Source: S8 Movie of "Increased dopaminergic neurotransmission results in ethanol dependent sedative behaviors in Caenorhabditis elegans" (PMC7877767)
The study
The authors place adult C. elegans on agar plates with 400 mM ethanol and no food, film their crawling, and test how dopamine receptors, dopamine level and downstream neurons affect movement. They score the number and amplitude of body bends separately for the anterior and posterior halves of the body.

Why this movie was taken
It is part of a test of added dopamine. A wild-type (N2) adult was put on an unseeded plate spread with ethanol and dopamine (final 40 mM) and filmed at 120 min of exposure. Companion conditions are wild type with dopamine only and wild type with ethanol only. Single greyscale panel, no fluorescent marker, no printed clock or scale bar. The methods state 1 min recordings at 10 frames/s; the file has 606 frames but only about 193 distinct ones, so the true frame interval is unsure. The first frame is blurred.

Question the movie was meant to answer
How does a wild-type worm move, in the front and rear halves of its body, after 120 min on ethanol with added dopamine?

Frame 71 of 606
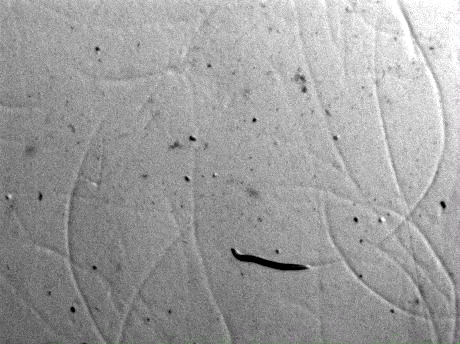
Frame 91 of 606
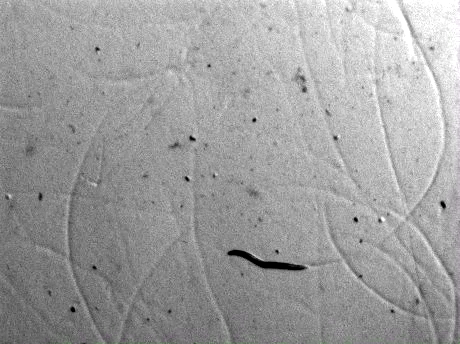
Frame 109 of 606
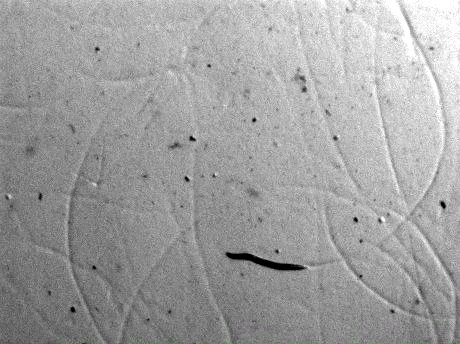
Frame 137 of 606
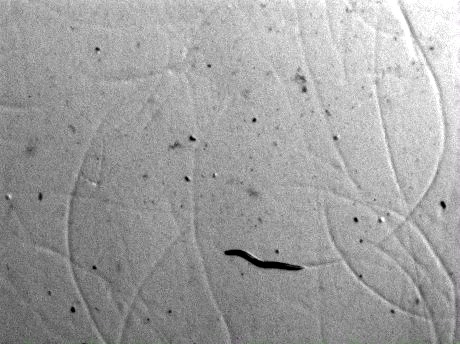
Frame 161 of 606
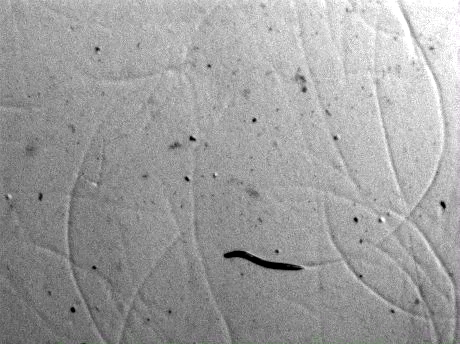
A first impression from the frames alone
Two sides of the head rhythm have different shapes: a brief steep hook one way, a long shallow hold the other way. Every sharp hook sampled (about frames 67-71, 116, 181, 246, 311, 383, 523, 605) turns to the same body side. The opposite phase is shallow and much longer; earlier measurement put the head there about 65% of the time against about 25% on the hook side, while the companion worms were near even. In normal crawling the two half-cycles are close to mirror images. A general loss of muscle force should weaken both sides, so this suggests unequal dorsal and ventral drive, or a head oscillator that spends unequal time in its two states. Which side is dorsal cannot be seen, and an individual quirk is possible.

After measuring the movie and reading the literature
One drugged worm swings its head unevenly
One worm exposed to alcohol plus dopamine flicked its head briefly and sharply to its right and kept it shallowly to its left for about 70% of the time, in all seven complete cycles, but none of six worms in other conditions showed the same strong bias, so the cause is unknown.

The decisive test, whether other worms given ethanol plus dopamine do the same on a known body side, cannot be run: there is one such worm and its vulva is not visible. In other conditions, 0 of 6 worms in 5 movies repeats the strong bias.

In this worm, however, the uneven rhythm is real. It crawls slowly with a nearly straight, trailing rear while its head swings steadily. All 9 hooks go to its right. Across 7 of 7 complete cycles the head spends 0.61-0.75 of the cycle to the left, and the left phase is always wider. The right swing is deeper in 6 of 7, by about a quarter on average. The left phase is better described as an early peak and a shallow plateau than as a hold.

Path curvature does not explain it: 70% left remains after the mean is subtracted, and the absolute tip direction, after removing path rotation, is equally skewed (-1.05). Neck posture exaggerates the left peaks and contributes in some frames. The same code gives equal sides in the two normally moving companions (0.51 and 0.49).

The path curves to the hook side, and right bends dominate the body from 30 to 60% of its length. It is tempting to say that the hook steers the worm, but this is untested and three measurements speak against a simple version. Left bends are as large or larger at 70-80% of the body. The mean head angle points left, away from the curve. And S2, S11 and the upper S9 worm curve more without this waveform. A rule that sedated worms bend deepest toward the inside of their curve also failed.

Weak likenesses exist: both S9 worms are left of the neck 64% of the time, and some dop-2 cycles reach 0.79, though mixed. These keep a milder bias of the sedated gait possible, but do not show it.

The source reports circling with a dragged rear in dop-2 and the same gait in this treatment. Fig 3C-D plots this experiment as unsigned bend number and amplitude. The nearest paper opened shows ventral circling when SMDD head neurons are lost or misregulated. What is left as new is the measured inequality of time per head side in a single treated worm. An individual quirk is the safest reading. Signed head curvature with vulval side in many worms per condition would decide.

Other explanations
1. Neck geometry: the head looks left because the neck still carries the right hook. FOR: frames 401-419 show a nearly straight head on a slanted neck; left 98th percentile drops from +42 to +30 with absolute direction. AGAINST as whole cause: absolute tip skew stays -1.05. About 10%.
2. Offset from path curvature. AGAINST: survives mean and trend removal. Under 5%.
3. Unequal dorsal/ventral head drive, or a two-state head oscillator with unequal states, caused by ethanol+dopamine (the first reader's idea). FOR: misregulated SMDD head-neuron activity gives ventral circling; NLP-12, downstream of dopamine, acts on SMD. AGAINST: 0 of 6 other worms, including two NLP-12 overexpressors; no replicate of the treatment; side unknown. About 6%.
4. A steering bias that is part of the sedated gait in general. FOR: all 4 other sedated worms have net one-sided body curvature. AGAINST: 0 of 4 has the strong time bias. About 15%.
5. Imaging artefact, duplicates, or agar grooves. AGAINST: visible by eye, duplicates removed, stable along the path. Agar effects not excluded. Under 5%.
Weak muscles on top of an existing bias could also give this picture, so the argument against muscle weakness is not decisive.

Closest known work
Nearest opened: PMC6010301 (passages): trp-1 trp-2 loss, SMDD ablation or SMD activation gives ventral circling; SMDD activity is misregulated in the mutant. Same: one-sided steering during forward crawling. Differs: genetic/optogenetic, side known, no drug; turning angle rather than time per head side in the passages read.
PMC7877767 (source, opened): same gait and circling; no side-resolved head measure.
PMC8560089 (passages): normal head bending is non-sinusoidal, slower bending than straightening; roughly the same on both sides, so it does not explain left/right inequality.
PMC8626090 (passages): NLP-12/CKR-1 on SMD changes head bending and turning, PDE dopamine suggested upstream; no ethanol and no sustained side bias in the passages read.
PMC4854516, PMC4148232: openings only, not opened.
Left as new: only the measured unequal time per head side in one ethanol+dopamine worm.

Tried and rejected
Causes tested and rejected as full explanations: mean offset, path rotation, neck reference.
Idea rejected: 'sedated worms bend deepest toward the inside of their curve'. Relative head angle fitted S2, S11 and upper S9 but not lower S9; with detrended absolute tip direction it vanished in S2 (-45/+43) and S11 (-76/+75) and reversed in upper S9 (-69/+54).
Idea narrowed: a wholly one-sided body wave; true only at 30-60% of length.
Segmentation faults fixed: S7 corner object and S9 wrong object (replaced by 16, 22, 28); S11 lost frames (fixed in 18). Use a check, not 20, for S9. S11 has 3 full cycles and upper S9 very few. Checks gave no result.
Tests that could not be run: more treated worms, vulval side, calcium imaging, untreated worms.

